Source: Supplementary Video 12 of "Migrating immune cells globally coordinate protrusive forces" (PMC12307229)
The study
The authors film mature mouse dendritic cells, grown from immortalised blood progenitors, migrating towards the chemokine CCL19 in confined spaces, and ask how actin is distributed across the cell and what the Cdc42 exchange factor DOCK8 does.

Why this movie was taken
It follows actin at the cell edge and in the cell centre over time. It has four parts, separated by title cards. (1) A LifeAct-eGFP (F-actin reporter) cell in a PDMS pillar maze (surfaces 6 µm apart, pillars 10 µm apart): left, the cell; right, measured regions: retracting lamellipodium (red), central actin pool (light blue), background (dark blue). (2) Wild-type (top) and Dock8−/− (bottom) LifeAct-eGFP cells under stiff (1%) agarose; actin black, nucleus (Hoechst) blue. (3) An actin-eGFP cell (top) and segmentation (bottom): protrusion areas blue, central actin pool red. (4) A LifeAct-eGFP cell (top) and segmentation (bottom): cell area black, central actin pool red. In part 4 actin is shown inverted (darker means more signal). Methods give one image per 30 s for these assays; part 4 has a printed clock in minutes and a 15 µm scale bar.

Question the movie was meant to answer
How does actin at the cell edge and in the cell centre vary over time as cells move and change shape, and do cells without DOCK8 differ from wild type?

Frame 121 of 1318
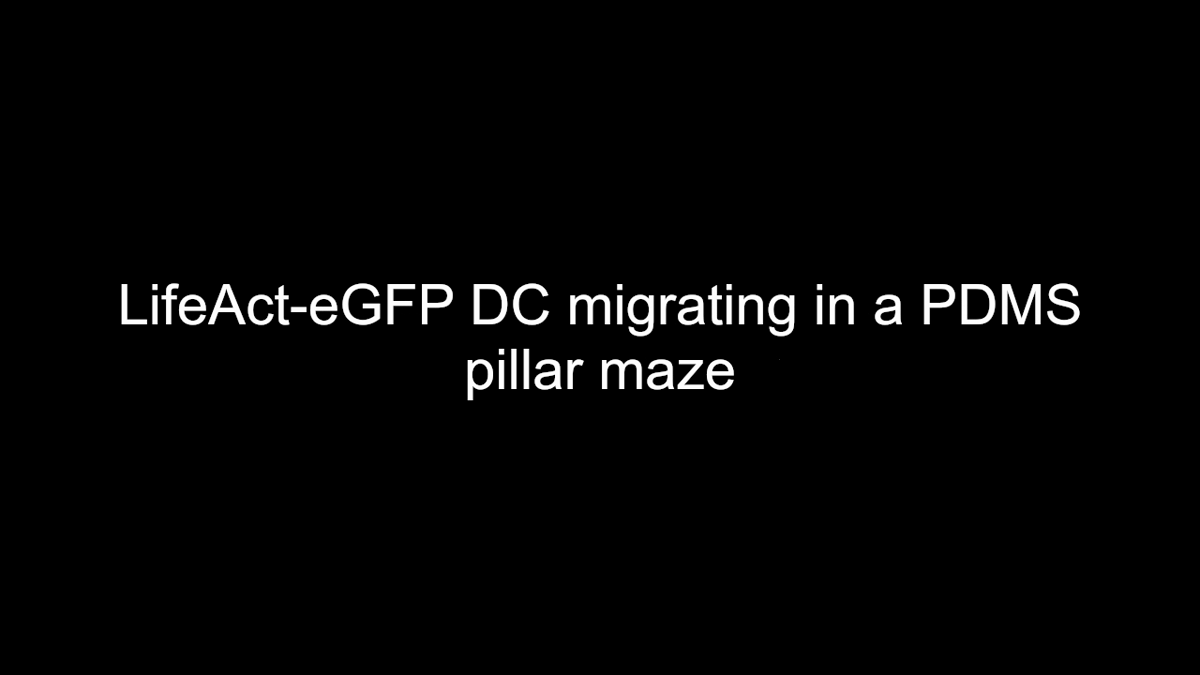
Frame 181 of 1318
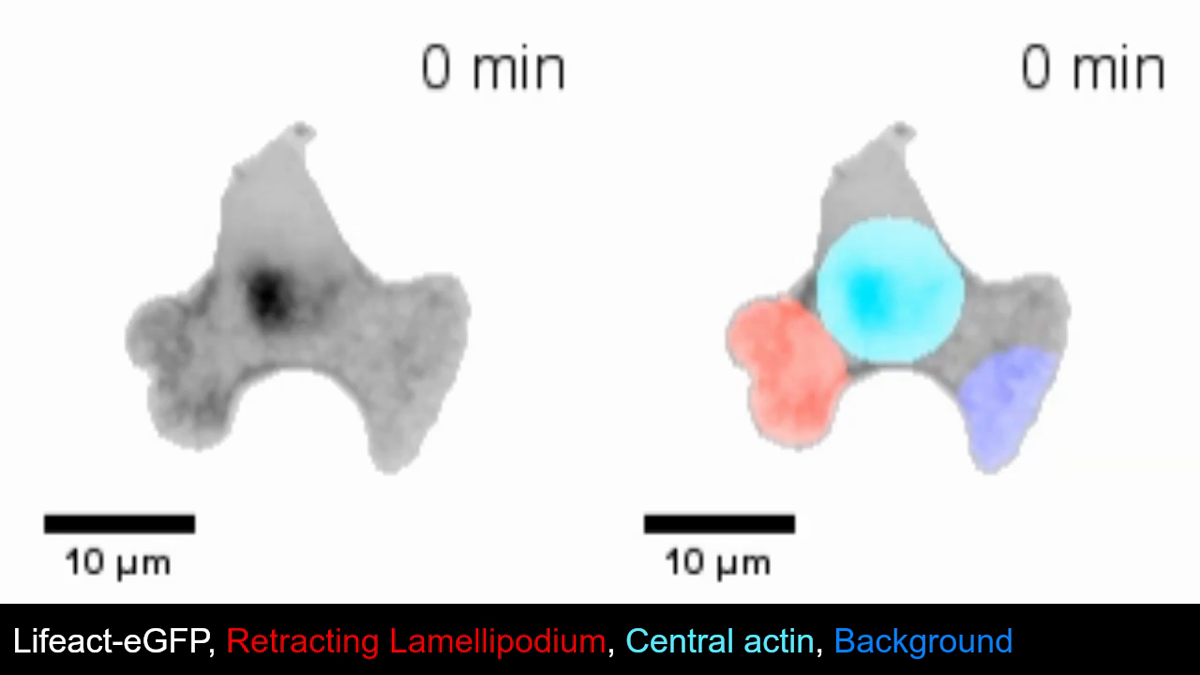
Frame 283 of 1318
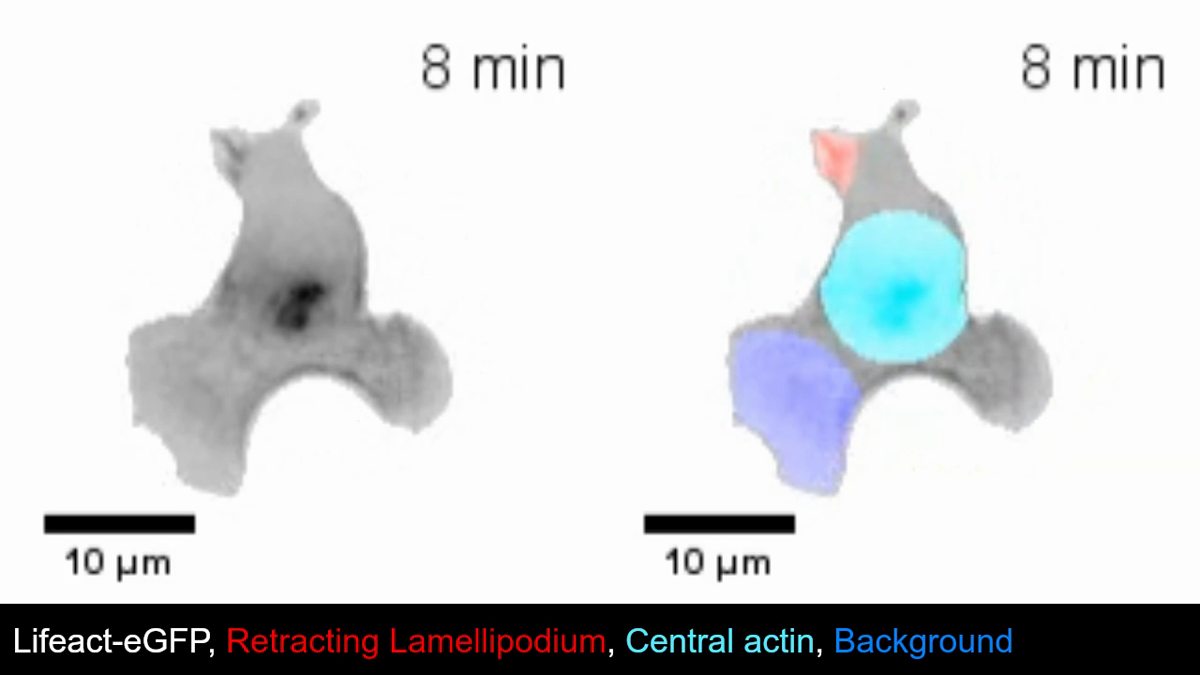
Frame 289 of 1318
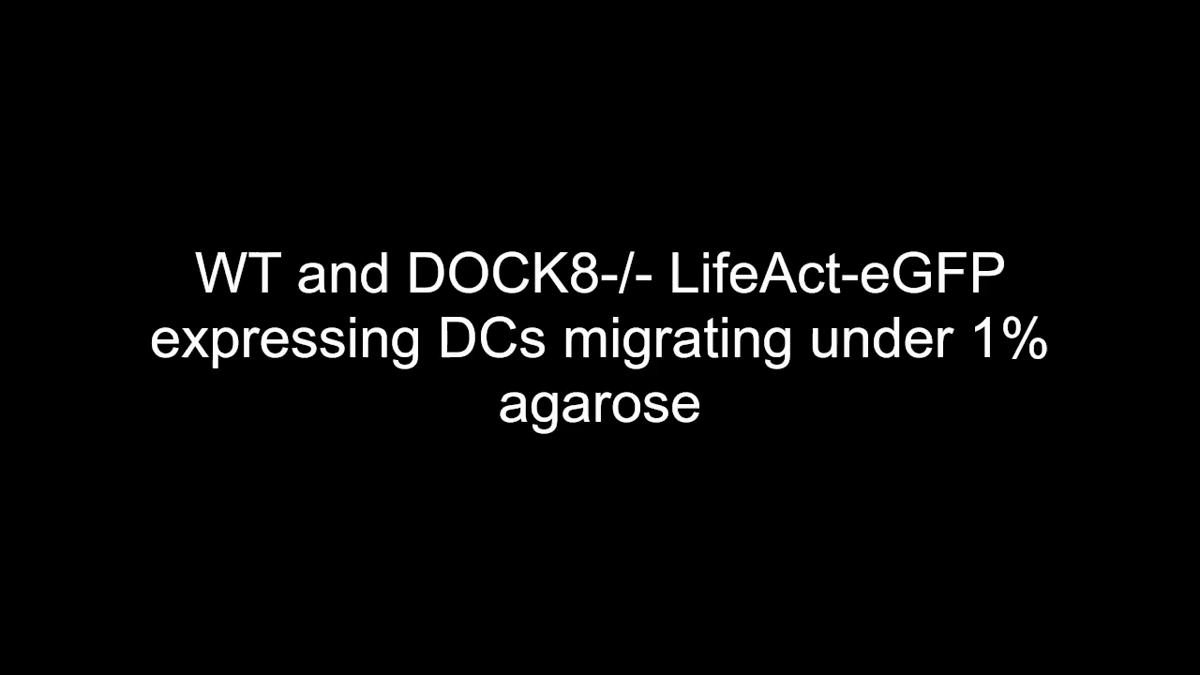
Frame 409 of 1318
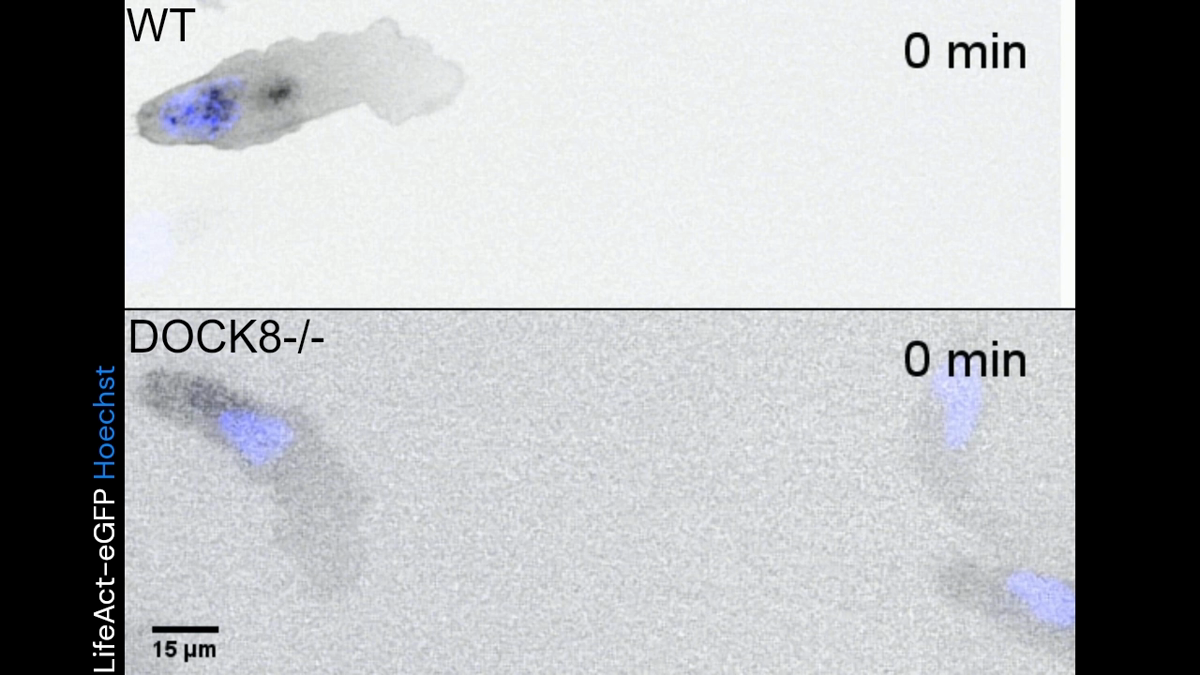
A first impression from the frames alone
Edge and central F-actin rise and fall in opposition twice within one retraction. Seen: the focus is strong at 0 min, weak and diffuse when dense clumps fill the losing arm (the arm is still very dark at 6 min), and strong again by 8 min when the arm is a remnant. The other arm stays evenly pale. My notes record a whole-cell mean that is nearly steady, which argues against bleaching or expression change. Inference: the pools share limited actin or nucleators, or one signal switches between the two sites. One cell shows correlation only.

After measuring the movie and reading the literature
Edge and central actin alternate during one retraction
In one dendritic cell moving between pillars, the arm being withdrawn filled with dense actin clumps twice while the actin spot in the cell centre was mostly weak; the opposition between the two sites is already the paper's reported result, and only 2 of the 4 cells measured here showed it.

What could not be tested comes first: no volume dye, photoactivation or perturbation exists for this maze cell, and no second maze cell is large enough to measure. Cause and mechanism are therefore open, and the two-pulse claim rests on one retraction.

I recovered the authors' own regions from the coloured panel and measured the grey panel in all 18 images. The see-saw is real in peak density. The losing arm brightens at 2 min, dims at 3.5, brightens again at 5-5.5 and then fades. The central focus is bright at 0 min, low from 2 to 5.5 min and bright again by 7-8 min. The 95th percentiles correlate at -0.84, surviving detrending and surrogates. Saturation and signal closure are too small to explain this; thickening is not excluded.

Several measurements limit the first reader's account. The centre has one broad trough, not two. The sites overlap at 1.5 and 6 min. The winning arm also gathers clumps on its upper flank. The amounts do not balance: the arm doubles while the centre is steady, then both lose signal together, and integrated excess shows no significant opposition. Dividing by the background region weakens the relation to -0.36. A simple transfer of a fixed visible pool is not supported, although competition for monomers or nucleators remains possible.

Across cells, 2 of 4 measured show opposition. The second, under soft agarose in Supplementary Video 4, has two edge-clump episodes, with the focus falling about 30 s later (r=-0.82), but I chose that cell by eye, dropped contaminated images, and found only -0.14 without those choices. In part 4 of the main movie a losing arm clumps strongly while the focus peak stays bright, and a 4 µm confiner cell shows no relation. Coupling is not obligatory. I prefer local clumping at collapsing edges plus a separately regulated, partly coupled focus; this is inference, consistent with myosin at retracting protrusions in the peer-review file.

The source paper already reports the core. It states that retractions come with a central rise, shows this same cell in Extended Data Fig. 4f, averages 24 cells in 4g, gives a negative cross-correlation from 81 cells in Fig. 4h, and proposes competition. Left over are the pulses in this one arm and the lack of balance, which a reviewer had asked about.

One caution: the figure labels images 4, 8 and 13 min with a 15 µm bar, the movie 1.5, 3.5 and 6 min with a 10 µm bar, so absolute time and size are uncertain.

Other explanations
1. Competition for limited actin or nucleators (the authors' reading; about 30%). For: population anticorrelation, stronger front actin in Dock8-/- cells, the Video 4 cell, pale cytoplasm falling when summed excess rises (r=-0.87; partly built in, since excess is measured relative to it). Against: amounts do not trade one for one, and both pools fall together for two minutes; focus peak unchanged in part 4. LifeAct reports protrusion actin poorly, as the authors concede.
2. Position and pillar geometry: the focus spreads while the body is displaced round the pillar and sharpens once it settles in the gap (about 12% as sole cause). For: the focus moves along the pillar wall and is strong again with the body in the neck. Against: the Video 4 cell has no pillars. Untested in the maze with more cells.
3. Thickness, focal plane or display normalisation (about 8%). For: widefield, no volume dye, near-constant mean, low percentile tracks arm mean (r=0.83). Against: clumpy texture; closure effect about 10 of about 70 grey levels.
4. Myosin-driven compaction of arm actin: fits inside the best explanation. The peer-review file reports myosin light chain at retracting protrusions and not in the central pool; not imaged in this cell.

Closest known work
PMC12307229 (source; opened) is nearest: same cell, same regions, same negative relation. Left as new: two arm pulses in this one retraction, and the failure of the amounts to balance. PMC12889812 (opened, passages): zebrafish neutrophils and PLB-985 cells shift F-actin between centre and leading edge with confinement or Cdc42/WASP loss; no edge-centre time course within one retraction in the passages read. PMC6586355 (opened, passages): bead assay; actin networks compete for a limited protein pool; same principle, not this cell type or timing. PMC5730206 (not opened, abstract opening only): IQGAP1 at retracting areas of melanoma cells; related to retracting edges only.

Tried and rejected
Conserved-pool test by integrated excess: no one-for-one trade. Area above threshold: r=-0.46, detrended -0.15, changes 0.00. Means divided by background region: r=-0.36, minimum with the edge 1-1.5 min later than the centre, so lag direction depends on normalisation and I claim none for the maze cell. Divided by whole-cell mean: r=-0.75. Video 4 cell: -0.14 on all images before removing contaminated ones. Part 2 WT and part 3 GFP-actin cells viewed, not measured: no retracting arm filled with clumps comparable to the maze cell. Video 13: too small. My earlier wording that the focus recovers only as the arm disappears was too strong: recovery starts at about 6 min with the arm still dark. Searches found only the general principle.

